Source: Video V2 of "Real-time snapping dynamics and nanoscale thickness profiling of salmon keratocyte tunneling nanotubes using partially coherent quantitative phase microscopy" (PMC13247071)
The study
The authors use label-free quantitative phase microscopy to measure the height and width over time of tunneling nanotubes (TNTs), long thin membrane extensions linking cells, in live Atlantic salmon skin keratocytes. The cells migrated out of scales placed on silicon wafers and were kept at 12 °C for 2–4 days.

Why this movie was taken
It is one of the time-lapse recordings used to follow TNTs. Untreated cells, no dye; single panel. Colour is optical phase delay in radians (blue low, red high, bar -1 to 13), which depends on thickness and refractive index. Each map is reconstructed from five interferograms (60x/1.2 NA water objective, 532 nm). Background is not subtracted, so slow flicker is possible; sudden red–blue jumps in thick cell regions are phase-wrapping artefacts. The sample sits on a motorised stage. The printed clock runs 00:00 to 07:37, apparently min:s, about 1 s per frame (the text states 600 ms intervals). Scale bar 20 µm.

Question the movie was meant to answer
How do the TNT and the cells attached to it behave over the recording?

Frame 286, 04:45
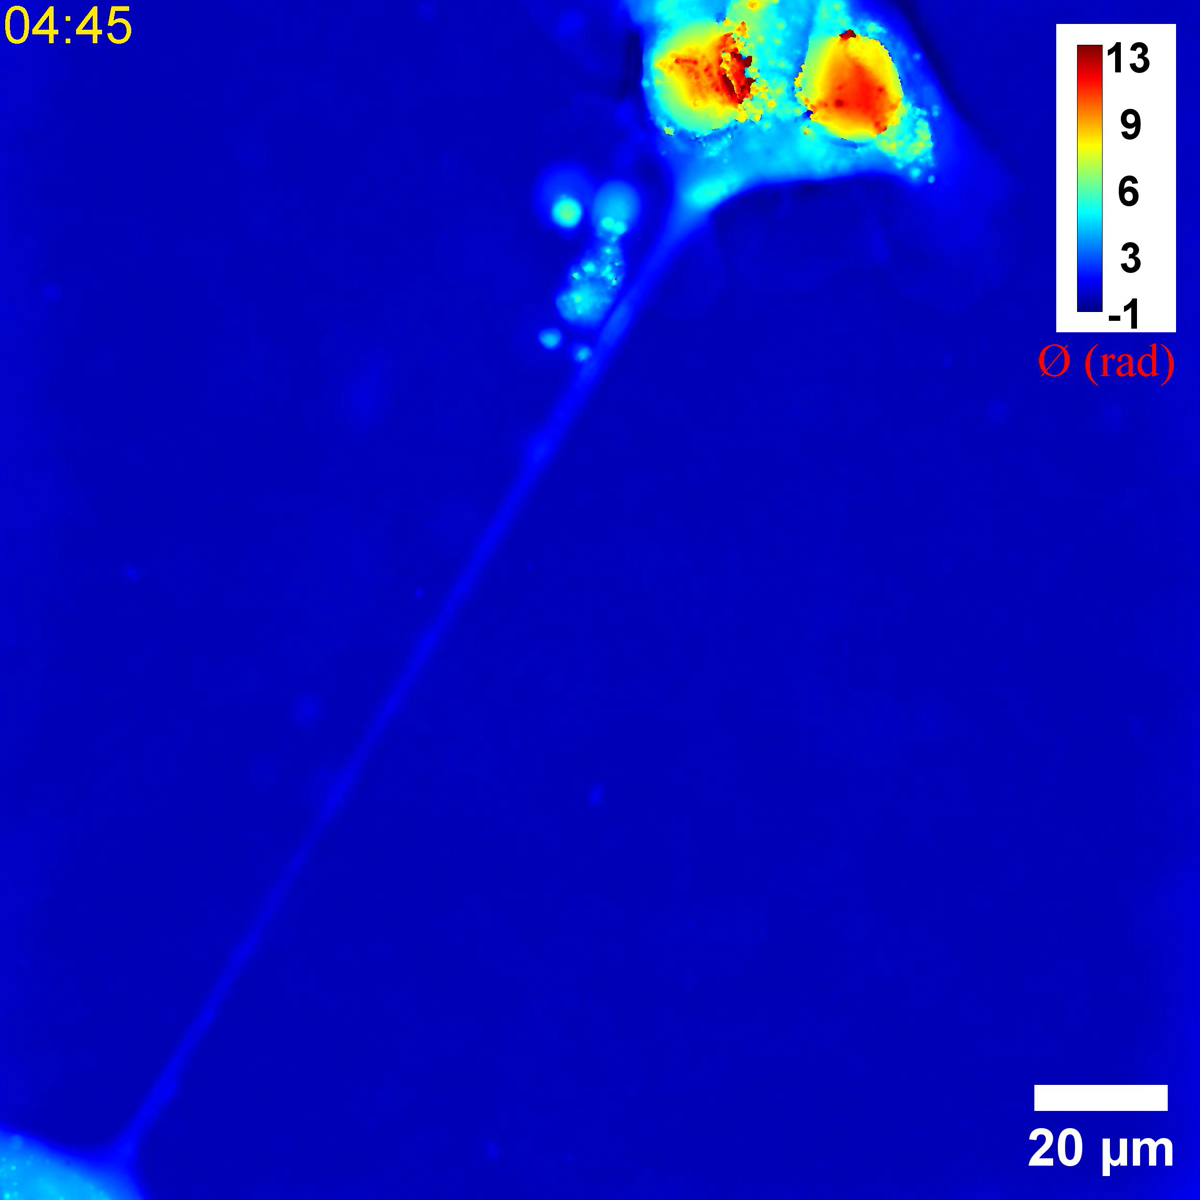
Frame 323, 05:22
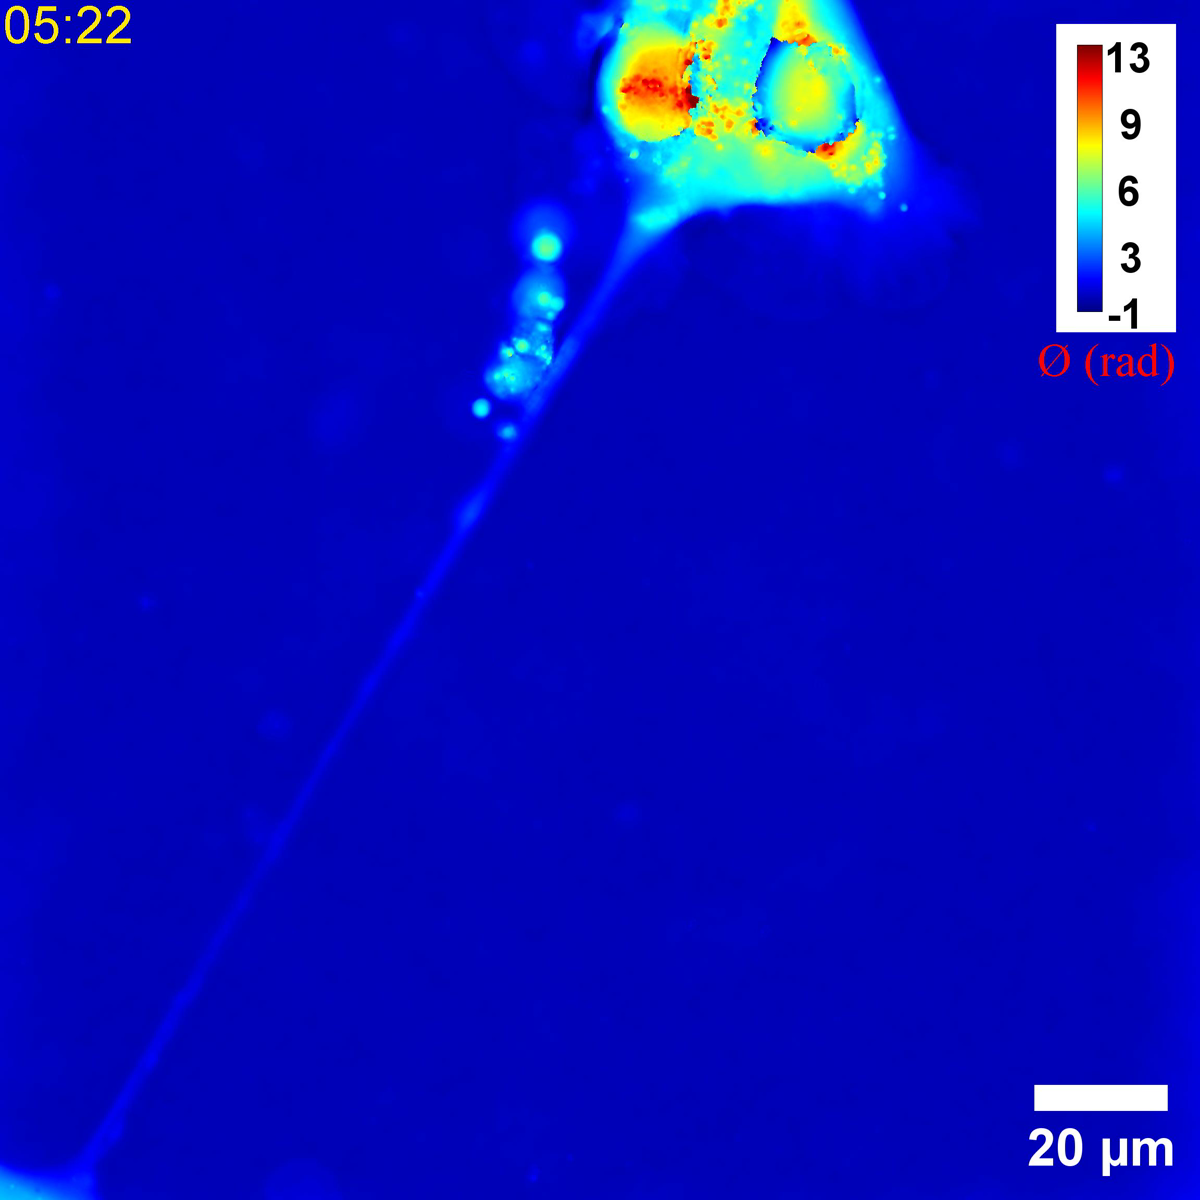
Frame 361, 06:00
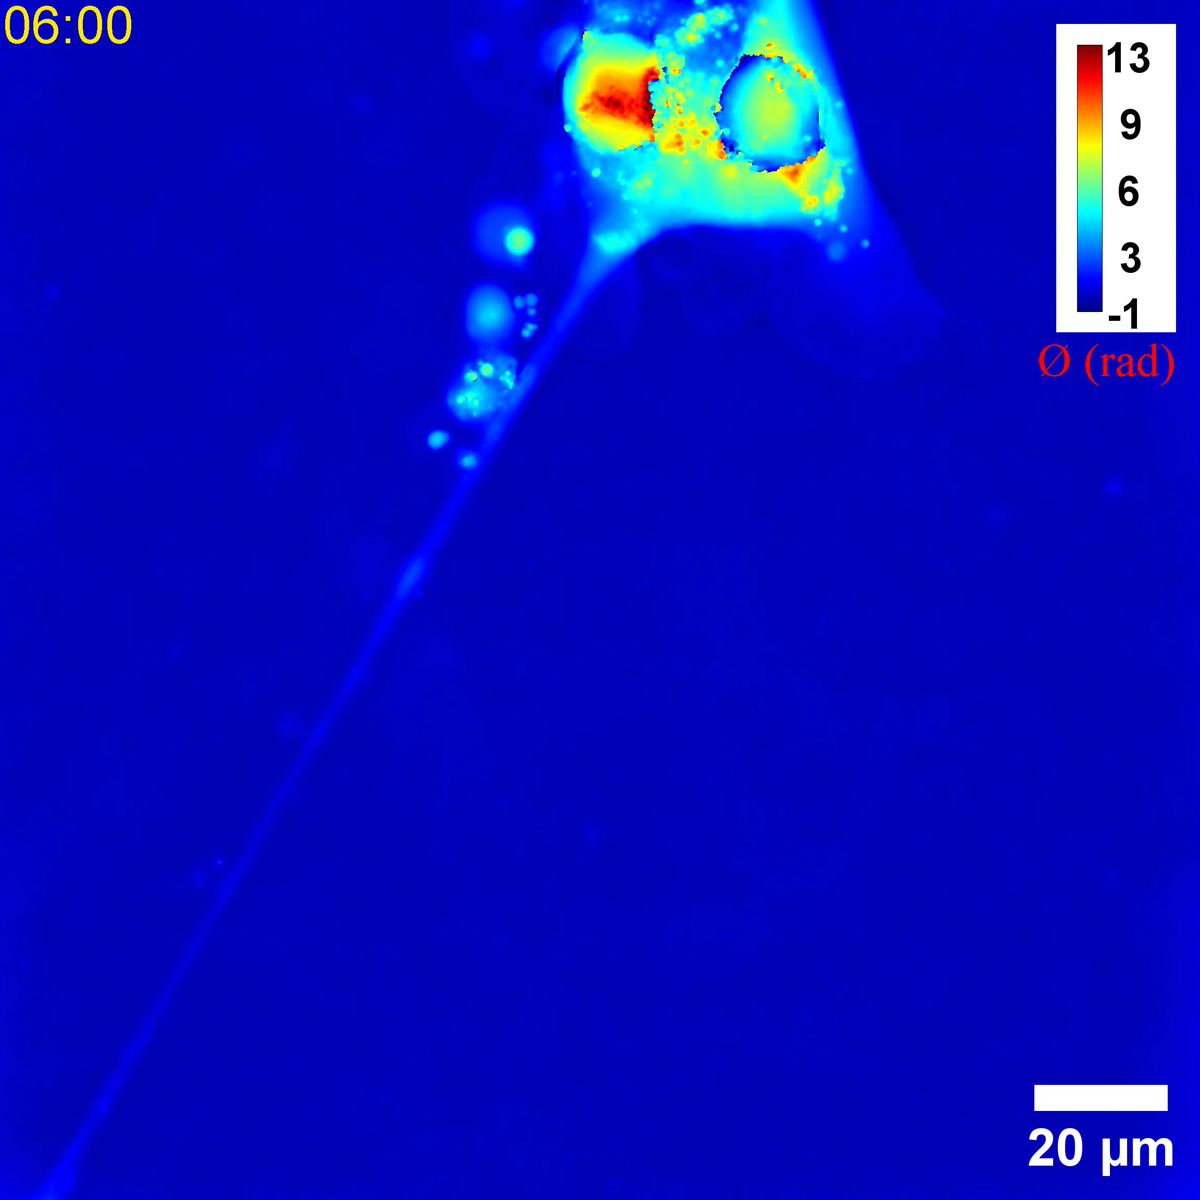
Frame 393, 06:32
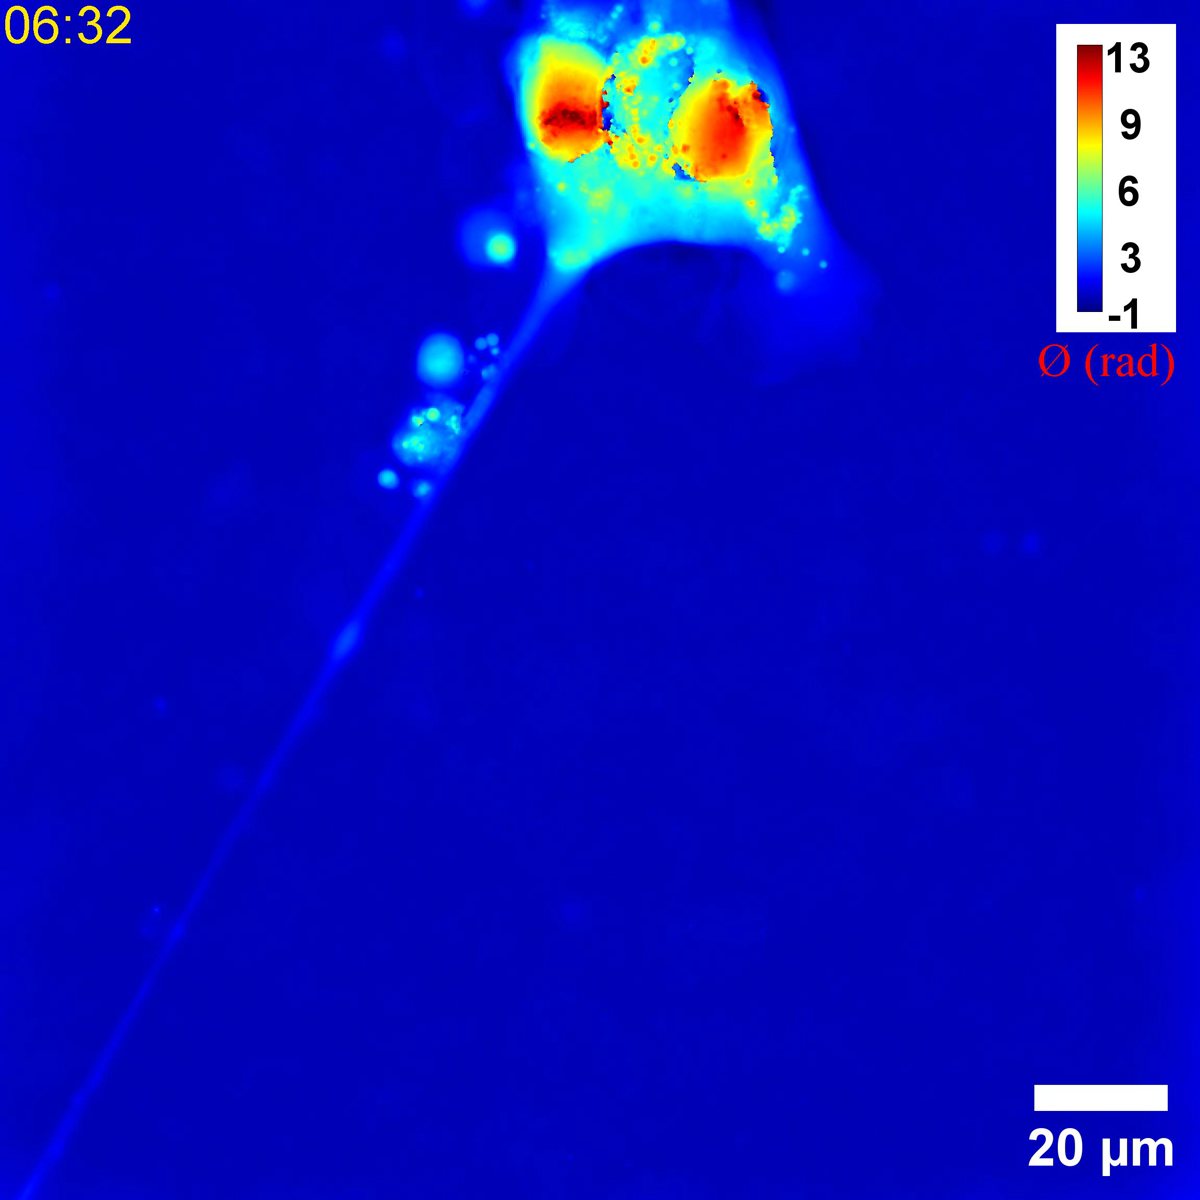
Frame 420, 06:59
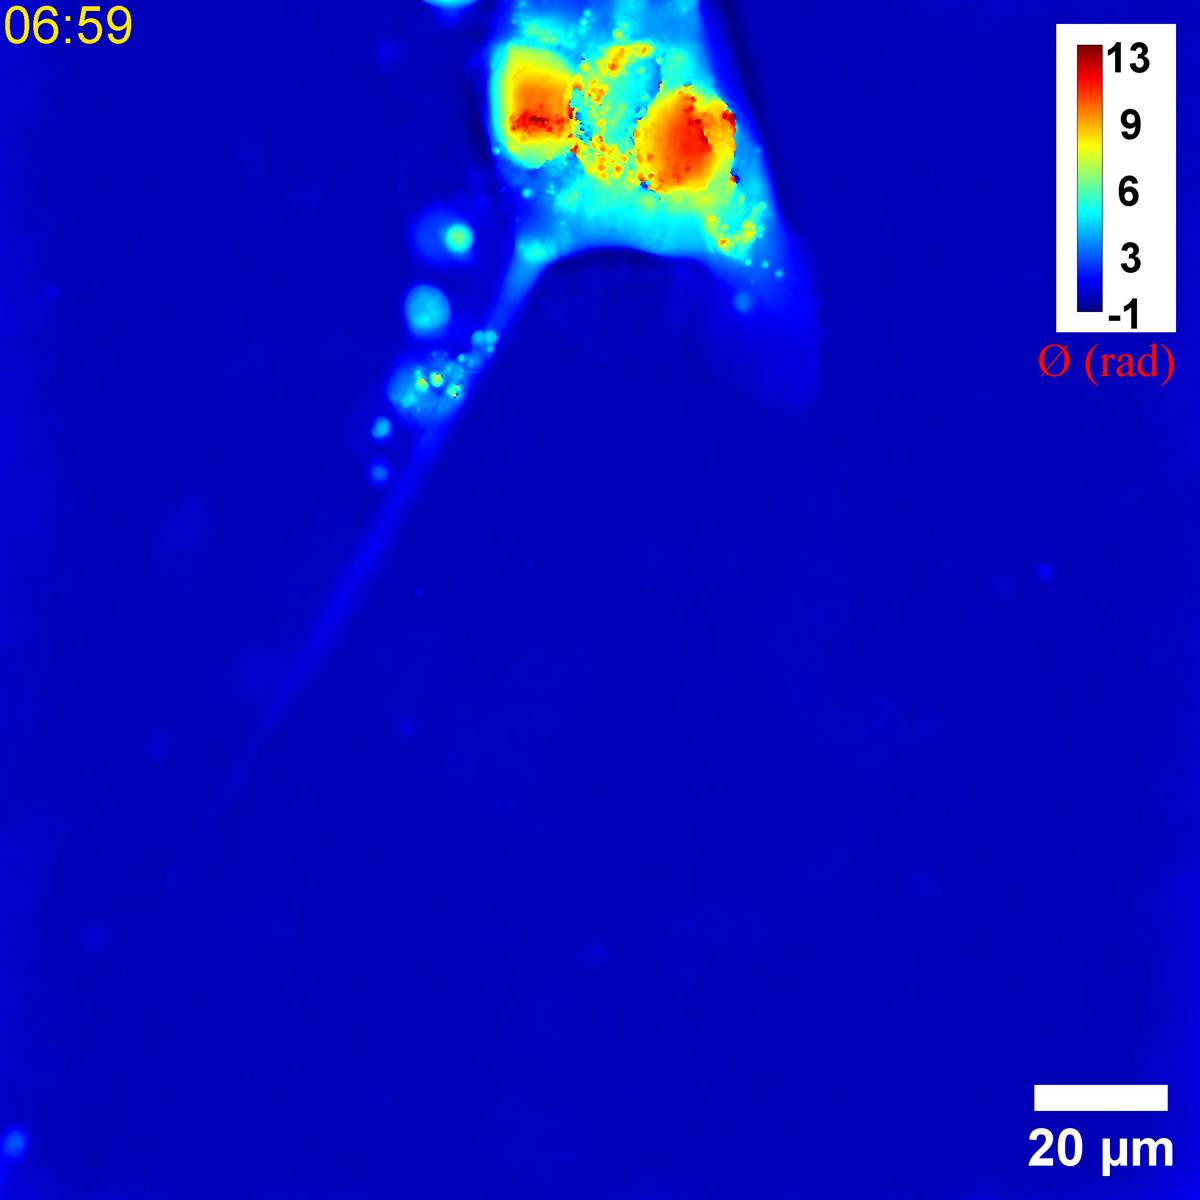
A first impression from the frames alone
The swelling's slide accelerates toward rupture and may be a slow failure rather than cargo transport. Seen: the swelling holds its distance from the foot for about 4 min, then slides at roughly 0.15 µm/s, then 0.2 µm/s, then more than 1 µm/s just before everything on its near side leaps away. Cargo transport has no obvious reason to accelerate into a break. Inference: slip or peeling of an adhesive contact would, because the remaining contact shrinks while the load persists. If so, swelling speed is a visible warning of rupture, and such motion in other label-free nanotube movies could be misread as transport.

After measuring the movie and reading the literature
A bead speeds up before its nanotube breaks
In one fish skin cell nanotube, a bead slid along the tube faster and faster for about 25 seconds, and the tube then gave way just behind the bead; why it did so is untested.

First the limits: this is one bead on one tube, 0 of 4 other breaking tubes repeats it, and no test of cause can be run on these files.

A thin tube joins two groups of salmon skin cells and carries a bead on its upper part. The first reader said the bead's slide speeds up toward the break and suggested slip or peeling of an adhesive contact.

The acceleration is real. I decoded the colours to phase, made a kymograph along the tube and measured the bead against marks lower on the same tube, which removes field drift. It creeps at 0.04-0.10 µm/s until about frame 385, then moves at about 0.27, 0.5 and 0.85 µm/s in successive intervals to frame 410. One constant speed, or a single change of speed, fits badly. A smooth exponential and two steps fit almost equally, so the exact law is open. The reader's early speeds were too high and the long standstill is not confirmed.

A second phase follows. Between 411 and 412 the bead jumps about 8.6 µm and the tube below leaps with it, yet the tube stays continuous until 415 and parts between 415 and 416, just behind the bead. The slide thus precedes failure, while the fastest motion is failure itself.

The cause is inferred. The upper stretch lengthens 2.5-fold and the lower shortens, while overall length changes by about 4%. The tube behind the bead thins and breaks there, which suits yielding of the upper tube. Against this, the tube ahead of the bead thins as much before the jump, taper contributes to both, motion dies out within about 15 µm below the bead, and the upper stump stays straight rather than snapping back. Two overlapped tubes sliding apart would also leave such a strand; the images cannot resolve one strand from two. Motor transport explains the runaway poorly.

It does not generalise. MOESM6 has a sliding bead without runaway. MOESM4 and MOESM5 show small rises in their last 10 frames (0.10 and 0.22 µm/frame), and MOESM7 covers too few frames. MOESM8, intact in view, shows no runaway over the frames measured. Bead speed is therefore not shown to be a warning of rupture.

The paper plots height at a fixed rupture site for ten frames and calls snapping mostly sudden, though one trace declines over about 4 s. I found no account of bead motion there; the Fig. S1 image was not seen. PMC9551289, the nearest other paper opened, tests nanotube strength without bead motion in the passages read. Searches reached titles and abstracts only.

Result: one measured case of an accelerating bead before a break; mechanism and generality untested.

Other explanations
1. Two overlapped tubes sliding or peeling apart, the bead being the tip of one (the first reader's idea), about 30%. For: after the break a straight tapered strand remains, reaching about 30 µm beyond the bead's position before the jump, and shortens slowly (rows ~890 to ~860 over 40 frames); bead motion is local. Against: two strands are never resolved, and the strand may have been drawn out at 411-415. Not separable without labels.
2. Internal cytoskeletal core pulling out of its membrane sleeve, about 13%. No label to test.
3. Motor-driven cargo, about 5%. Against: staged acceleration, then whole-tube movement at 8.6 µm/s and a break at its rear. The slow early slide alone is compatible with cargo.
4. Drift, focus or dropped-frame artefact, about 2%. Against: speed is measured against marks on the same tube.

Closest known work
Nearest opened: PMC13247071 (source): same tubes, pre-snap height change at a fixed site; no bead kinematics in the parts read.
PMC9551289 (opened, keyword passages only): HEK293 nanotubes are elastic; separation faster than 0.5 µm/min tends to break them; F-actin sets tensile and cadherin flexural strength. Same: mechanical rupture, adhesion matters. Differs: no bead slide before rupture in those passages.
Not opened, search abstracts only: PMC6334941 (theory of solid bodies moving in membrane tethers), PMC7018976 (beaded nanotube shapes), PMC11900186 (tension-driven bulging on retraction fibres), PMC13578904 (actin contraction in membrane nanotubes); none of the openings shown mentions an accelerating bead before a break.
Left as new: the measured, staged acceleration of one bead on one tube before it breaks.

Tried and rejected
Lab-frame bead speed rejected because the field drifts about 0.2 µm/s. Windowed kymograph flow was noisy. Mark tracks 'm915' and 'mup' jumped between features. Row-by-row lag estimates at 411-417 gave false matches; only the bead step at 411-412 and the kymograph picture are used. Bead integrated phase (about 6-10 rad·µm²) is too noisy to show that the bead collects material, and the frame-410 'mass' includes debris. A fixed substrate reference was sought and not found. The claim that thinning is confined to the trailing side was dropped: the leading side thins equally. The claim that the other tubes show no late change at all was dropped.

